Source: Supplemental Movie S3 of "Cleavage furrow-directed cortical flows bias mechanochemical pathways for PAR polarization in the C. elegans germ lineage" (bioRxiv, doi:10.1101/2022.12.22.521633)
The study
The authors ask how PAR polarity proteins become organised in the germline precursor cell P1 of the C. elegans embryo, which is born with its sister AB when the zygote divides.

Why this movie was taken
AB and P1 membranes coincide at their contact, so signals from the two cells cannot be told apart there. About 30 s after cytokinesis the whole of AB (left cell), including the contact, was bleached by laser; a small region at the anterior end of AB was then re-bleached every 30 s so that remaining signal should come from P1 (right cell). Midsection confocal images, greyscale, four separate embryos: PH(PLC1d1), a general plasma membrane marker (top left); PAR-3 (top right); PAR-6 (bottom left); PAR-3(S950A), lacking the main PAR-1 phosphorylation site (bottom right). PAR-3 and PAR-6 are anterior PAR proteins. The printed clock runs from cytokinesis (0') to ~5.5 min, 12 frames, apparently about 30 s apart. The intensity range is renormalised after bleaching (0.5'), so brightness cannot be compared across that step. Scale bar 10 µm.

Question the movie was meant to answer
Once signal from AB is removed, how is each marker distributed around P1, including along the cell contact, and does this change over time?

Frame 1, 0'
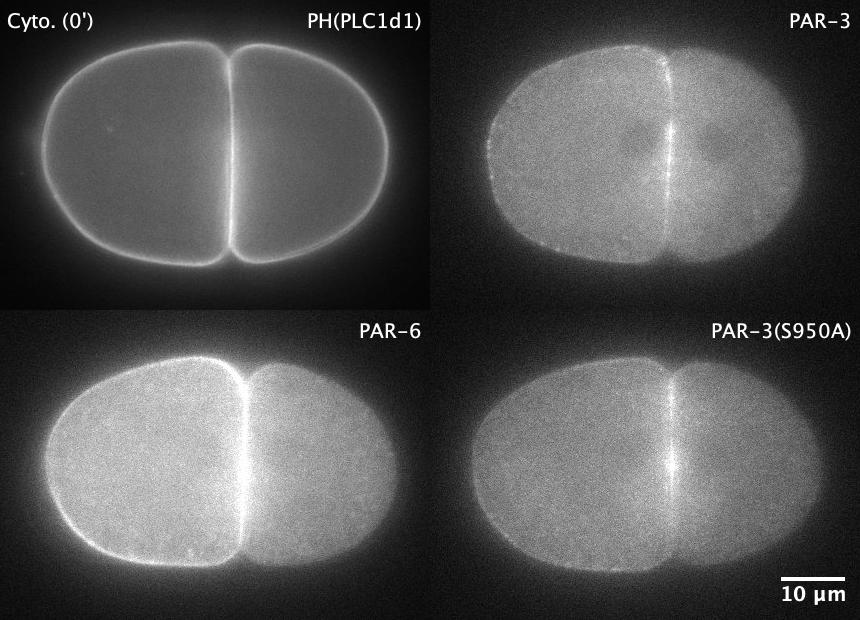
The zygote has just divided asymmetrically into AB, the larger anterior cell, and P1, the germline precursor, and their membranes now press together at the contact. In the zygote, anterior PARs (PAR-3, PAR-6, aPKC) and posterior PARs (PAR-1, PAR-2) hold opposite cortical domains by mutual antagonism; PAR-1 phosphorylation, largely at S950, helps keep PAR-3 off the posterior cortex. Known work shows that AB inherits mostly the anterior set, whereas P1 must re-establish polarity to divide asymmetrically again.

That inheritance is visible here. PAR-6 lines AB's outer cortex and is also richer in AB's cytoplasm, while P1's outer cortex is nearly bare. PAR-3 dots AB's cortex as small clusters, as expected of an oligomerising scaffold, and is scarcely detectable around P1. PAR-3(S950A) likewise shows no obvious enrichment on P1's outer cortex. PH marks both cells all round and is brighter at the contact, as expected where two membranes stack.

All three PAR reporters are also strong at the contact, with both PAR-3 forms most intense near its middle. Whether any of this belongs to P1 is unknowable yet: AB's membrane could supply it all. Bleaching AB should expose P1's share, with PH showing what membrane alone contributes.

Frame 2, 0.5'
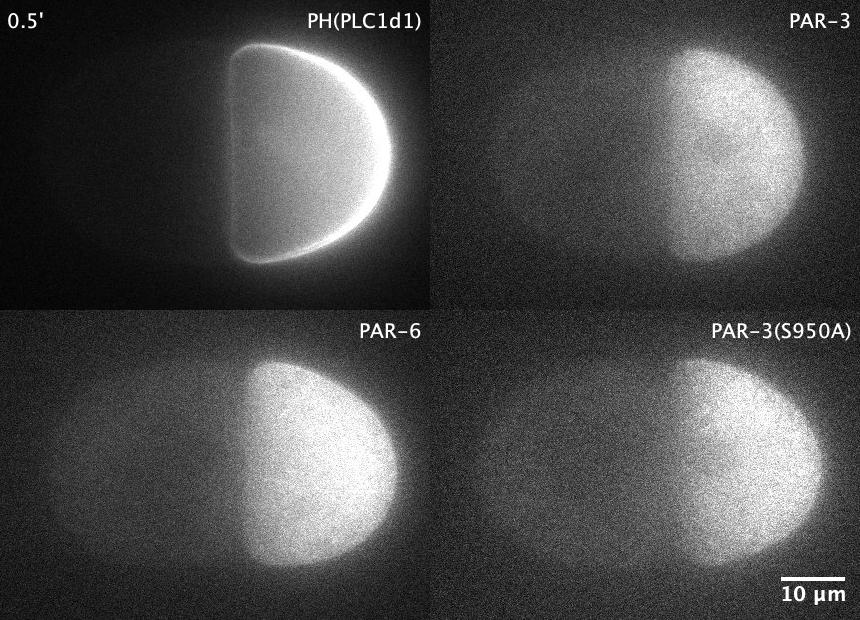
The laser, not the cells, caused this change: AB and the contact have been bleached, leaving P1's own molecules as nearly the only fluorescent ones. The bleach also hit P1's side of the contact. PH shows this, because P1's membrane must continue across the contact, yet PH is faint there and grades up to a bright posterior pole. The dark contact therefore does not mean that P1 lacked PARs there. Other work in fact links P1's early polarity to a modest pool of anterior PARs that cortical flows bring to the new contact during cytokinesis (PMC12632793).

What survives in P1 is a cytoplasmic pool of PAR-6, PAR-3 and PAR-3(S950A), with no clear enrichment on its outer cortex, even for S950A. The pools dim toward the contact, most plainly PAR-6, probably because bleached molecules have not yet mixed in. In both PAR-3 embryos P1 also has a round darker area, probably the nucleus excluding PAR-3; wild-type P1 already had it at 0', and in S950A it lies close to the contact.

This frame is thus a starting point. PH should refill the contact mainly by sliding along P1's membrane. PARs returning there would probably bind from P1's cytoplasm, but new recruitment and replacement of bleached PARs would look alike.

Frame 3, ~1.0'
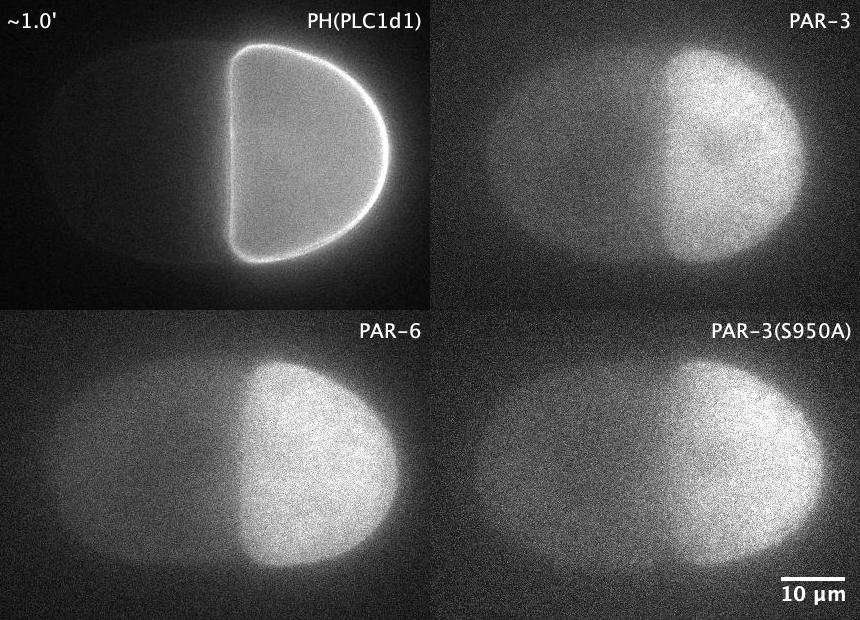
PH has re-spread around P1's whole membrane within about 30 s: the contact is again a continuous line, and the posterior pole's excess has dropped. The contact fills along its full length, middle included, rather than visibly creeping in from its edges. I therefore correct my earlier guess: lateral sliding probably plays a part, but PH also has a cytoplasmic pool and is known to unbind and rebind PIP2 within seconds, so exchange through the cytoplasm probably dominates. The contact remains somewhat dimmer than the pole, so redistribution may be incomplete.

The PAR cytoplasmic pools are mixing too. PAR-6 and PAR-3 now reach the contact more evenly, supporting the idea that the earlier dimming was bleached cytoplasm; S950A still fades toward it. AB regains a little signal in all four embryos, so some unbleached molecules, from elsewhere in AB or from P1, probably mix in and AB is not a perfectly empty source.

No PAR forms a distinct line at the contact yet. P1 thus has membrane there and fluorescent PARs beside it, so PARs enter this cortex more slowly than PH, either because recruitment is slow or because bound, bleached PARs give way slowly.

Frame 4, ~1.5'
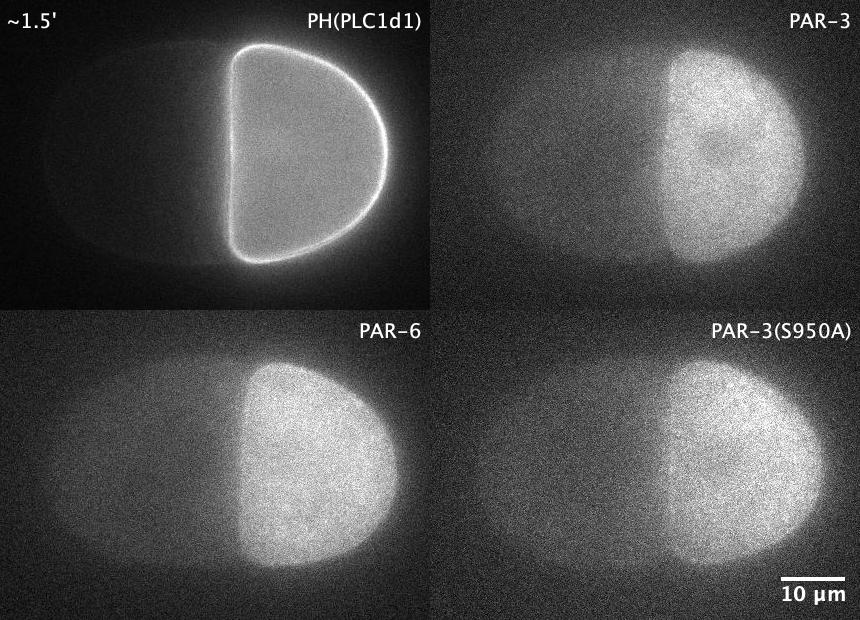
P1's cytoplasm keeps mixing, and the first hint of anterior PAR on its side of the contact appears. PAR-3(S950A) now reaches the contact with a much shallower gradient, and a faint strip with a small brighter spot lies near the contact's middle. With AB bleached, this most likely comes from P1's own pool, perhaps as PAR-3 oligomers binding the membrane. It is barely above the noise, however, and a remnant in AB is not excluded, so it needs to persist or grow.

Wild-type PAR-3 and PAR-6 fill P1 up to a sharper boundary but form no convincing line there, and none of the three clearly enriches on P1's outer cortex. It is too early to credit S950A's head start to escape from PAR-1, since these are single, separate embryos.

PH is now nearly steady at the contact, so its exchange is close to balanced while fluorescent PARs are only starting to enter the cortex. The darker centre in the PAR-3 cell, present since 0', is probably P1's nucleus excluding PAR-3; it has not changed clearly since then.

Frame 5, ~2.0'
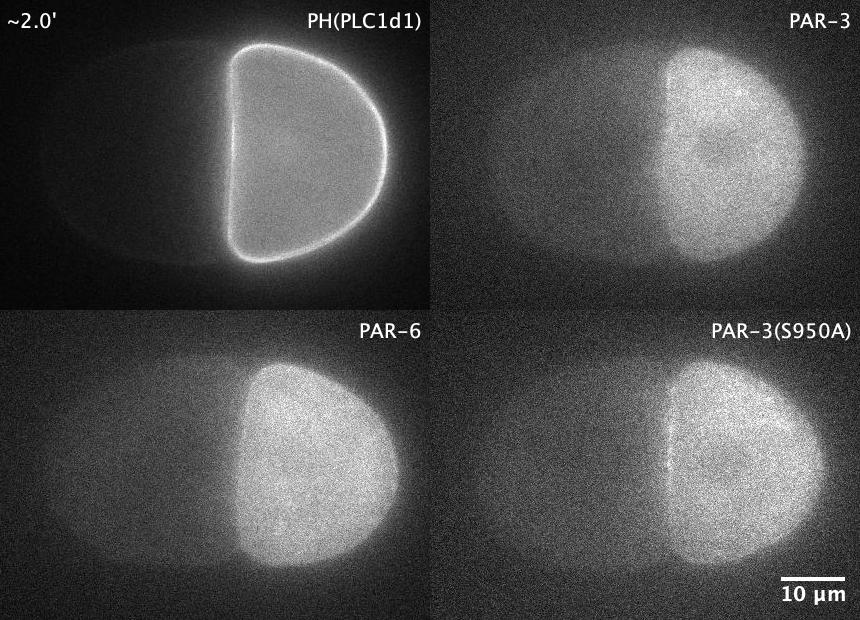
P1 is now loading fluorescent PAR-3(S950A) onto its contact-side cortex. The faint strip of the last frame has become a distinct, beaded line, strongest near the contact's middle and fading toward its edges, so the earlier hint was real. AB's re-bleached cytoplasm remains dim, so the line's growth is most simply explained by P1's own pool, although a small supply from AB's side cannot be ruled out. It may be new recruitment or replacement of molecules bleached there at 0.5'. Its beaded look suggests clusters, probably PAR-3 oligomers, which leave the membrane more slowly than monomers (PMC11383301).

P1's outer cortex shows no comparable line for the mutant. Loss of the main PAR-1 site thus does not load the outer cortex to the contact's level, but sparse clusters are easily missed in a midsection. In cortical views of dividing zygotes from the same study, S950A clusters stand out more on the future P1 cortex than wild-type ones do, and they drift toward the furrow. Such a flow could have stocked the contact's middle, where the furrow closes last.

Wild-type PAR-3 and PAR-6 still form no clear line, though their contacts bow very slightly toward AB, perhaps through a shift in the two cells' relative tension. PH is almost unchanged and is only mildly brighter mid-contact, so extra membrane does not explain the S950A line.

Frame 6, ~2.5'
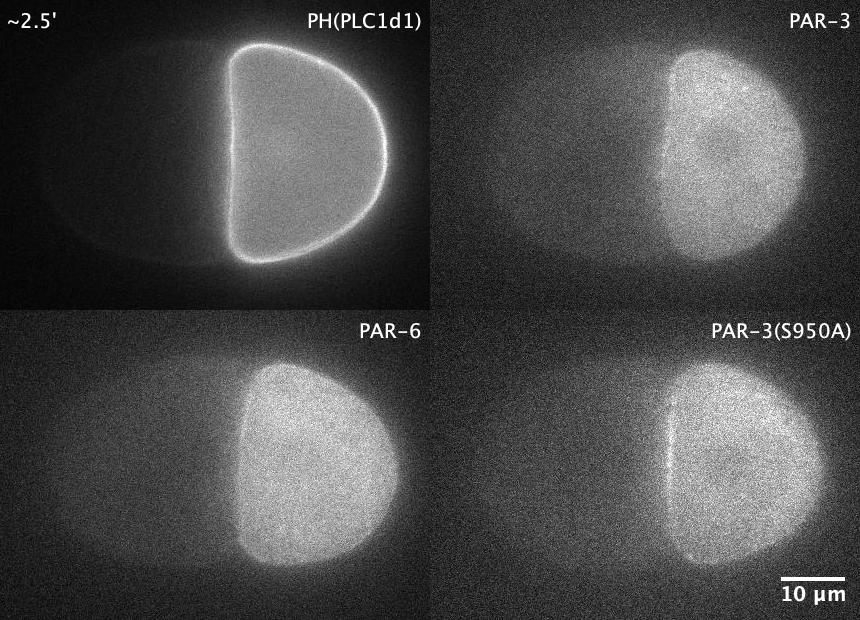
P1 keeps adding fluorescent PAR-3(S950A) to its contact-side cortex, and the beaded line has become brighter, longer and more continuous. It still peaks over the contact's central part and fades toward the edges. Binding from the adjacent cytoplasm would give this, with clusters growing, new ones filling the gaps, or bleached subunits being swapped for fluorescent ones; brightness alone cannot separate these. AB's cytoplasm is, if anything, dimmer while the line strengthens, which further favours P1 as the source. P1's outer cortex remains without clear enrichment, so binding is still favoured at the contact.

Wild-type PAR-3 and PAR-6 may now be starting the same process. Each has at most a faint brighter rim over part of its contact, so neither is convincing yet and both need to persist.

PH is essentially steady, so the S950A build-up reflects protein binding rather than added membrane. The dark centre in the PAR-3 cell is unchanged, as expected of a nucleus that was already there.

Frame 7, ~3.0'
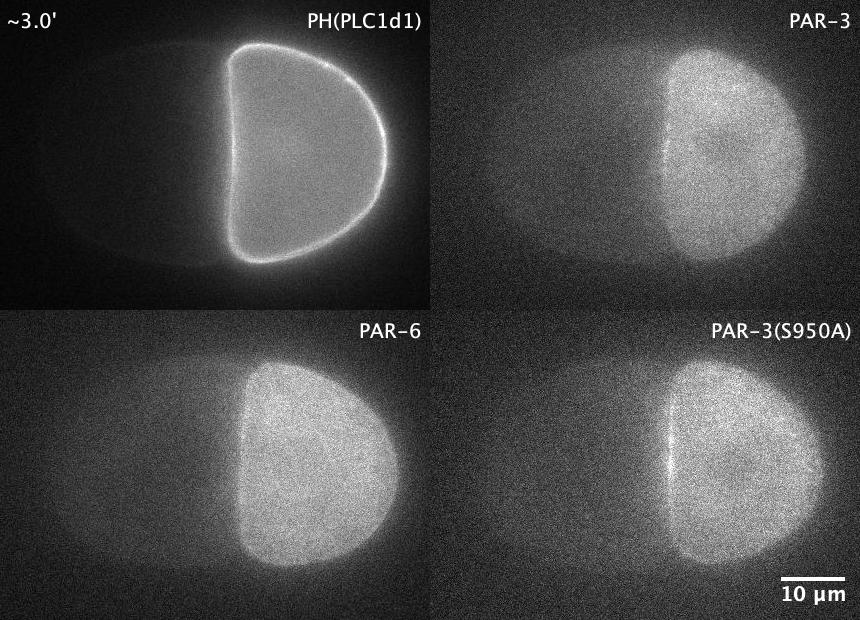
P1 is now loading wild-type PAR-3 onto its contact-side cortex too. The faint rim of the last frame has become a short, beaded line near the contact's middle, so that hint was probably real. Wild-type PAR-3 can therefore bind there with its PAR-1 site intact, and S950A is not creating a new binding place. The mutant's line is far stronger and more extended, brightest at its centre. Weaker PAR-1 inhibition could explain this by letting clusters bind earlier or stay longer, but one embryo of each cannot prove it.

PAR-6 also gains a faint, smoother rim along its contact. Averaged along the contact it is about as strong as wild-type PAR-3; PAR-3 is just easier to see because it is beaded. PAR-6 needs PAR-3 and CDC-42 for stable membrane binding in the zygote (PMC5563072), so near-joint arrival would fit, but these are separate embryos.

Neither PAR-3 form clearly enriches on P1's outer cortex, so a cue, an inherited pool or a permissive state at the contact probably sets the site. PH stays continuous around P1 with only a mild central rise. Its contact bows slightly toward P1, unlike the other embryos, which weakens my earlier suggestion of a shared tension shift.

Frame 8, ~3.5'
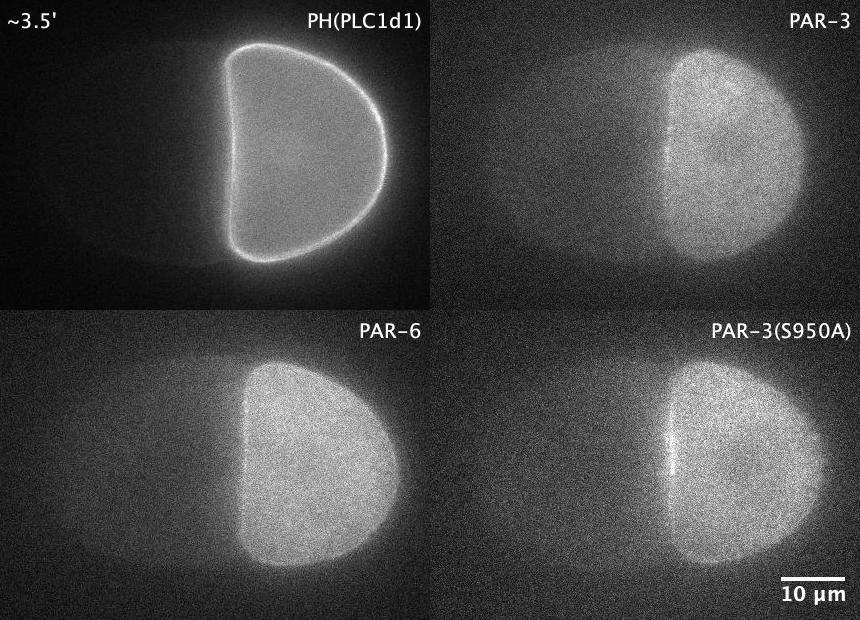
P1's PAR-3(S950A) line stops brightening and its central stretch thickens, from about 0.9 to 1.1 µm, while the line's edges stay faint. Clusters could be spreading or growing by self-association, which would favour places already rich in PAR-3. Frames 30 s apart cannot follow single clusters, so this remains a guess, and a slight tilt of the contact would also thicken the line.

Wild-type PAR-3 keeps its beaded line and gains a little, with faint spots now running beyond the middle, mainly along one half of the contact. The mutant is still several times stronger, but the gap has not widened. A difference is what PAR-1 limiting PAR-3 binding or clustering would give, though this is still one embryo each.

PAR-6 holds the faint rim that appeared in the last frame, about as strong as the wild-type PAR-3 line, so its recruitment looks real. P1's outer cortex still shows no clear enrichment of any PAR, and PH remains steady, only mildly brighter mid-contact.

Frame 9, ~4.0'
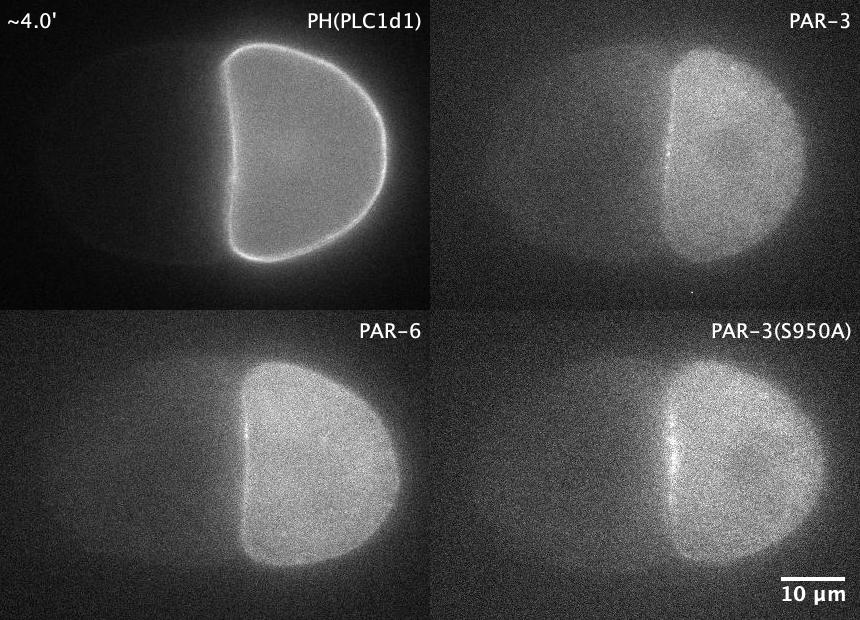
P1 now shows PAR-6 clearly on its contact-side cortex as well. The faint rim seen since ~3.0' has strengthened into a thin line with a brighter spot just off the contact's middle. It is about as strong as the wild-type PAR-3 line, and the two have become detectable at nearly the same time. That fits PAR-6–aPKC membrane binding that depends on PAR-3, as known in the zygote, but these are separate embryos, so it is no test of order.

Wild-type PAR-3 forms a finer, longer line with one compact bright spot near its middle, probably a cluster that has grown or newly bound. PAR-3(S950A) remains strongest, patchy, and distributed much as in the last frame: a strong centre, with little near the edges. Its amount has changed little since ~3.0', so binding and loss may already be near balance.

P1's outer cortex still shows no clear PAR line, and PH remains steady. The dark nucleus in the S950A cell, followed since the bleach, now lies about 3 µm farther from the contact than at ~1.5', whereas the wild-type PAR-3 nucleus has moved less.

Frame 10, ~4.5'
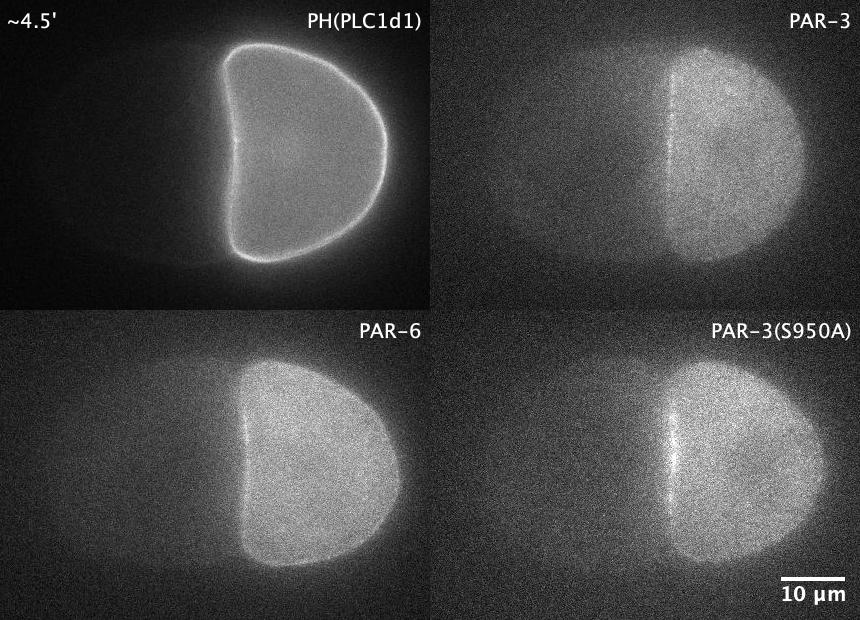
P1 holds an anterior PAR domain on its contact-side cortex, and the domain is becoming more continuous along the contact. In PAR-3(S950A) the patches of the last frame join as one weaker stretch beside the centre fills in; the line still fades before the contact's edges and is not clearly narrower or brighter at its peak. AB stays dim, so P1's own pool remains the likely source.

Wild-type PAR-3 forms a thin line mainly along one half of the contact, while its compact bright spot is gone. That cluster may have broken up, unbound or left the focal plane, so a single bright spot is a poor measure of recruitment; the line is better. PAR-6 keeps its line, and the stretch off the middle stays brightest.

PAR-6 also begins to show a faint rim on P1's outer cortex, clearest on one flank and much weaker than its contact line; the bleach spared this cortex, so this is probably real binding. Other work reports PAR-6 accumulating around P-blastomere membranes early in the cell cycle (PMC12632793). Neither PAR-3 form does the same.

PH is steady with no comparable contact band. The PH and PAR-6 contacts bow toward P1, perhaps because AB pushes harder, but PAR-3's contact is straighter, so curvature does not track PAR loading.

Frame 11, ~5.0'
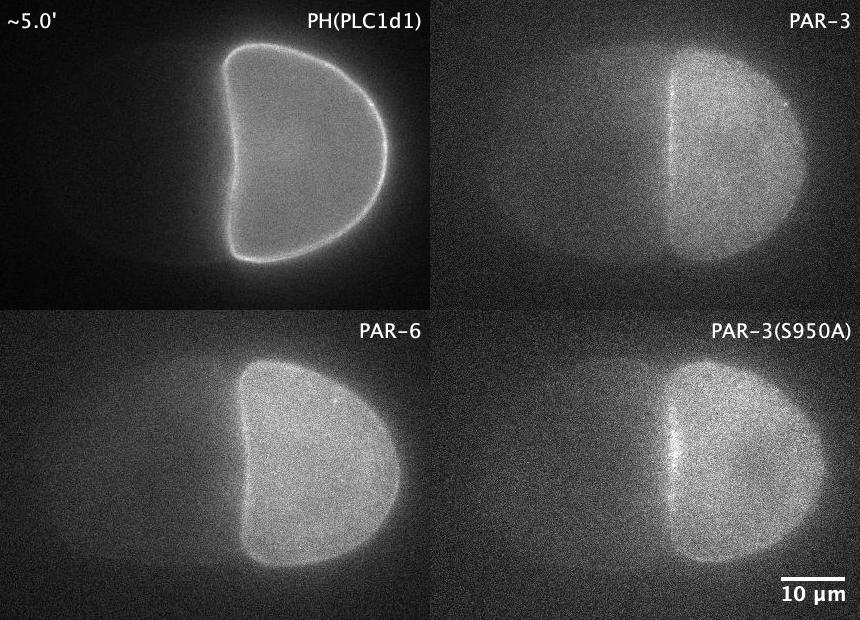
P1 is holding its anterior PAR domain on the contact-side cortex, with wild-type PAR-3 still strengthening. Its beaded line is clearly brighter than 30 s ago, mostly along one half of the contact and through the middle, so fluorescent PAR-3 continues to bind even with the PAR-1 site intact.

PAR-3(S950A) keeps its central peak and faint edges, but its band is broader, about 1.4 µm, and softer rather than clearly richer. A small tilt of the contact or a focus shift would explain that. Its total has changed little since about 3.0', so binding and loss in the mutant are probably near balance.

PAR-6 keeps a thin contact line without obvious gain, and its outer rim stays faint but present, so PAR-6 is not wholly confined to the contact. A lone PAR-3 speck on P1's outer cortex is too isolated to count as enrichment. PH is unchanged, so membrane supply still does not account for the PAR pattern.

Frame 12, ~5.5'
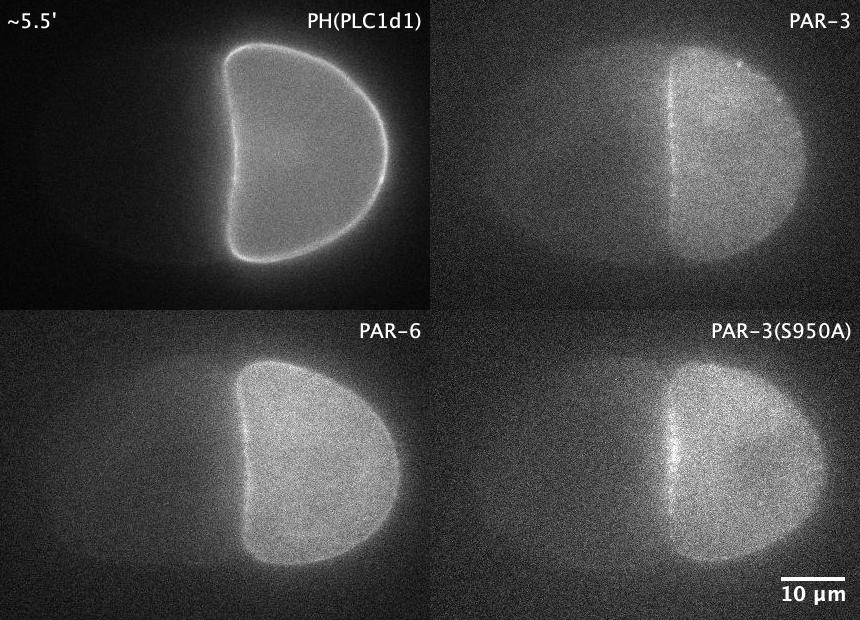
P1 ends the movie with its anterior PAR domain at the contact with AB. Wild-type PAR-3 is still creeping up and looks beadier, with separate spots joined by weaker signal. Clusters are probably binding, leaving or moving within a domain that itself persists. As since about 4.5', the line is stronger along one half of the contact and fades toward the opposite edge, so loading is not uniform.

PAR-3(S950A) keeps a central peak and a broad band, with a total near the level reached at about 3.0', which fits a plateau. PAR-6 keeps its thinner contact line, and its faint rim now runs around much of P1's outer cortex. PAR-6 is therefore enriched at the contact but not exclusive to it. PAR-3 shows only a couple of specks on the outer cortex, so occasional clusters can sit there without building a domain.

PH remains continuous around P1, so the PAR pattern reflects selective binding. Overall, fluorescent anterior PARs from P1's cytoplasm populate the contact within minutes of the bleach. Some of this may restore a pool that P1 received there during cytokinesis. The mutant's stronger line would fit a loss of PAR-1 inhibition, though one embryo each cannot show it, and what marks the contact remains untested here.

